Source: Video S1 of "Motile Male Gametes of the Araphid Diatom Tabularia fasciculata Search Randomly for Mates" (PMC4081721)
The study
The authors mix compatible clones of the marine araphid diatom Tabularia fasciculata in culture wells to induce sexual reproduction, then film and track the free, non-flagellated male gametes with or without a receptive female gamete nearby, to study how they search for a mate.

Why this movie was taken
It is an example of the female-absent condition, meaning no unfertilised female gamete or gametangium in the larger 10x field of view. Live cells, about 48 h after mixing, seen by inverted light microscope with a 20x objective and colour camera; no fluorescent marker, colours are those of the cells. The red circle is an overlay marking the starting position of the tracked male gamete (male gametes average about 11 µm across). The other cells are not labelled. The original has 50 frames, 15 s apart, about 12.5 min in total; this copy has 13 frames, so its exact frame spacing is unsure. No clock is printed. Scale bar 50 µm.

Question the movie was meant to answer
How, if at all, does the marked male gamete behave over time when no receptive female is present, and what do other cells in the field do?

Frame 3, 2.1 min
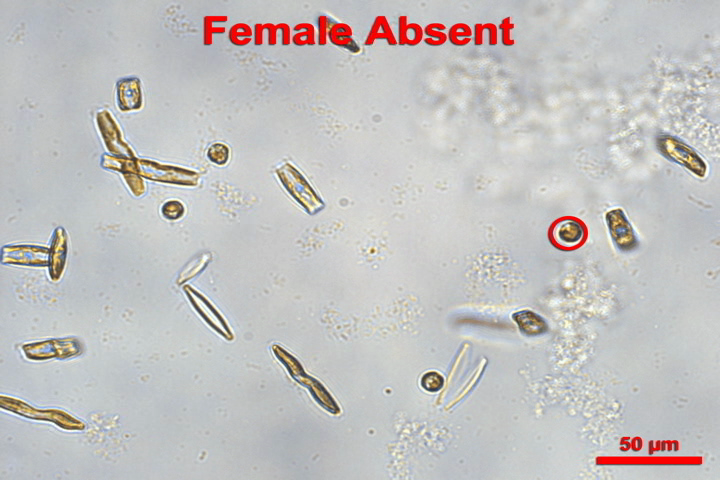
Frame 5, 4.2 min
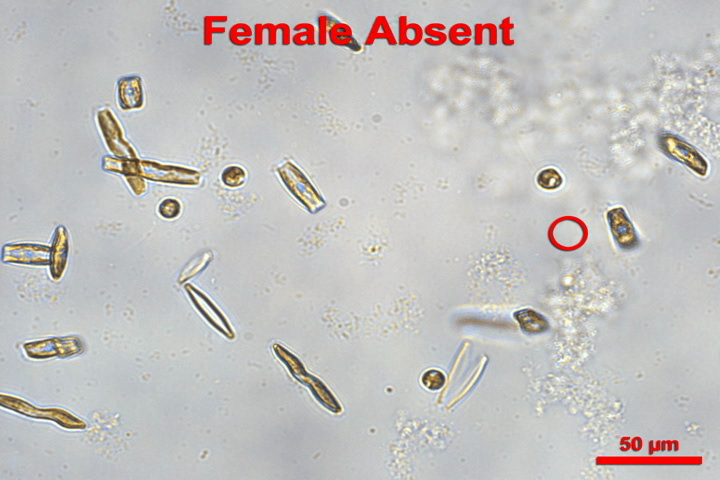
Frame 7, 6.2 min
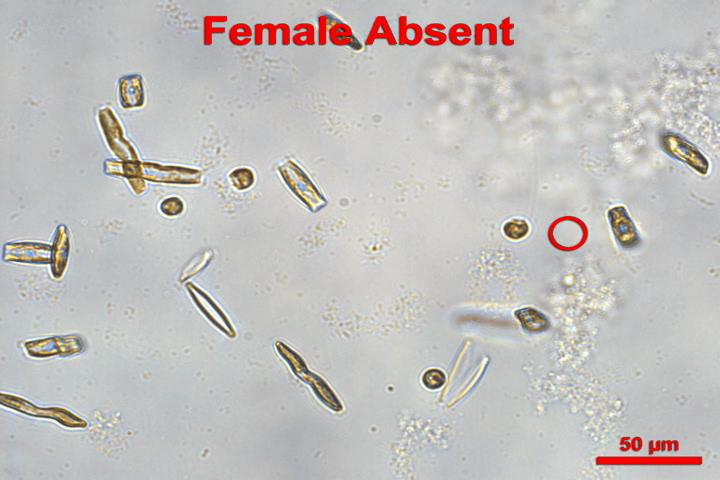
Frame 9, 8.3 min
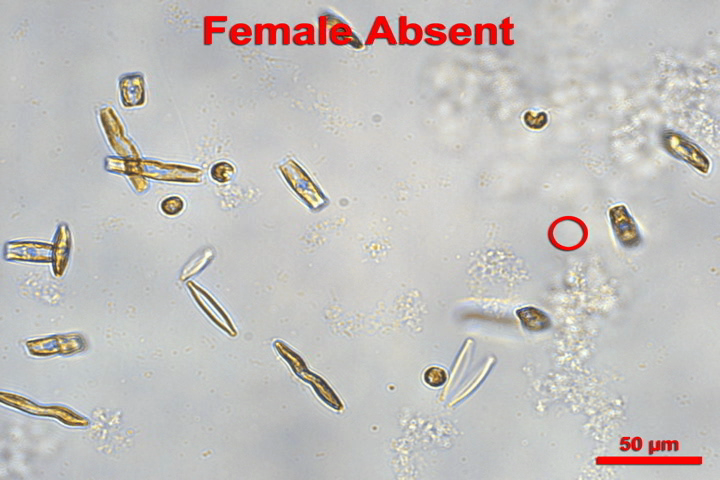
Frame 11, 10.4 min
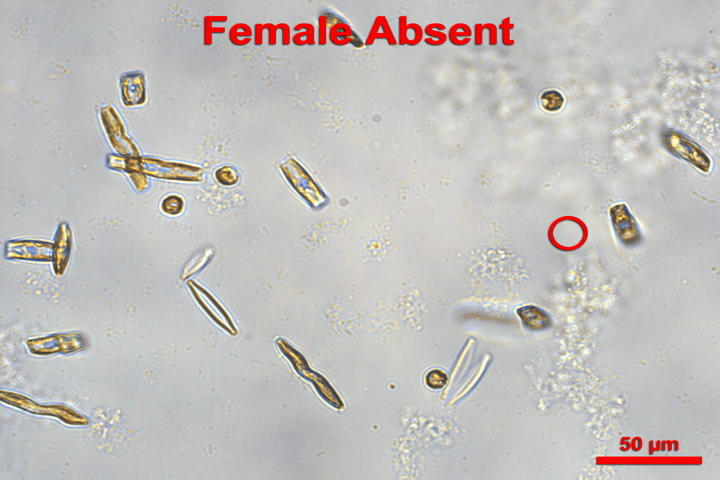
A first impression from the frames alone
A thread-like line marks the gamete's landing place about a minute before its longest jump. Seen: at 6.2 min a faint straight line, roughly 40 µm long, starts beside the marked gamete and crosses open ground. At 7.3 min the gamete lies close to where the far end was, after a displacement of roughly 50 µm, and the line is no longer resolved. Known: in the related araphid Pseudostaurosira, male gametes reel in sticky threads (PMC3202595). Inference: Tabularia may cast a projection, anchor it remotely and shorten it, so the far tip sets direction and distance before the body moves. This is the strongest mechanical clue in the movie, but it is a single case and shortening is not seen.

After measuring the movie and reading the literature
One diatom gamete thread pointed toward its landing
A free male diatom gamete bore a long faint thread pointing toward where the cell was a minute later, but this held for only 1 of 7 threads seen, and the paper already points out this long projection and the thread-driven jumps.

Male gametes of the diatom Tabularia have no flagella; they crawl and jump with thin projections. The first reader saw a faint line beside the marked gamete at 6.2 min and found the gamete near the line's far end a frame later.

The tests that limit the claim come first. Of 7 threads I could see, 6 in Video S1 and 1 in Video S2, only this one points to where the gamete went next; the other five in S1 are off by 73 to 168 degrees, and the S2 line is not followed. One thread of the same gamete touches a frustule in frame 6, yet the cell moves 33 µm away from it. The far tip is also uncertain: only about the lower 25-30 µm of the line stands out from background, and one of 25 shifted controls was as strong. Shortening and anchoring cannot be tested without the missing 15 s frames.

What remains is real. The line is present in frame 7 and absent from the same strip in the other frames where no cell covers it. Taking the tip by eye, the next step is 55 µm in a direction 3 degrees off, the longest in the movie. The distance match is soft: small changes in the tip give 4 to 14 µm to the landing position.

The structure is not new. The paper's legend to this movie says a long pseudopodium can be seen in the target gamete at about 2 seconds, and its text ties jumps to extrusion and retraction of pseudopodia. The jump is in its data too: my corrected track agrees with the farthest late outlier in Fig. 7B, apart from one poorer match at 6 min, and the step is near the largest reported move, 52.22 µm. The other figures do not show threads.

I think it about even that this thread drew the gamete toward its landing place, as reeling does in Pseudostaurosira; coincidence among fast cycles of extrusion is nearly as likely. At one-minute sampling the threads here do not forecast movement, though fast cycling would hide such a link. A 2012 Protist paper on the mechanism in Tabularia, cited in a check, could not be read and may contain the answer. The finding is an ordinary example of a structure and a motion the authors already describe, with one suggestive alignment left over.

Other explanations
1. Coincidence among repeated extrusion and retraction, the cell having moved by another thread in unseen frames: about 43%. For: 6 of 7 mismatched; the marked gamete's thread points elsewhere in each of frames 5, 6 and 7. Against: a 3 degree match has chance 0.017 for one thread, roughly 0.1 over seven (inference), and the 3 degrees depends on an eye-placed tip. Rapid cycling would also explain the mismatches without refuting towing, since a minute may span several cycles.
2. A trailing thread, or one not belonging to this gamete: about 4%. For: line along the cell's side. Against: authors' legend.
3. Scratch, fibre or codec artefact: about 2%. For: one shifted control reached similar strength. Against: absent in the other clear frames, named by the authors.
4. Flow: about 1%. Against: neighbouring frustules and gametes do not share the step.

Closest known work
PMC4081721 (opened): same movie; pseudopodium named and jumps analysed; thread-to-landing geometry not given. PMC3202595 (opened in passages): nearest mechanism; Pseudostaurosira male gametes extrude and reel in threads up to 84 µm and are drawn to the attached part; different genus, reeling seen directly. PMC5558960 (opened in passages): Plagiogramma males with 1-3 pseudopodia extruded and retracted and a drawn path. Davidovich et al. 2012, Protist 163:480-494, on the mechanism in Tabularia: not available, known only from the citation in a check, so what it shows is untested here. Left as new: only the alignment of one thread with one jump in Tabularia, which that unread paper may already contain.

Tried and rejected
Threads as a general forecast of the next position: rejected at one-minute sampling, 1 of 7. Exact tip-to-landing match of about 3 µm: withdrawn, as the upper line is not measurable. Automatic ridge search: unselective, scored halos and debris in every frame, frame 7 not separated from frame 10 (both 9.5), not used. Stage drift as cause of the step: rejected. Fig. 1A as this track: rejected.

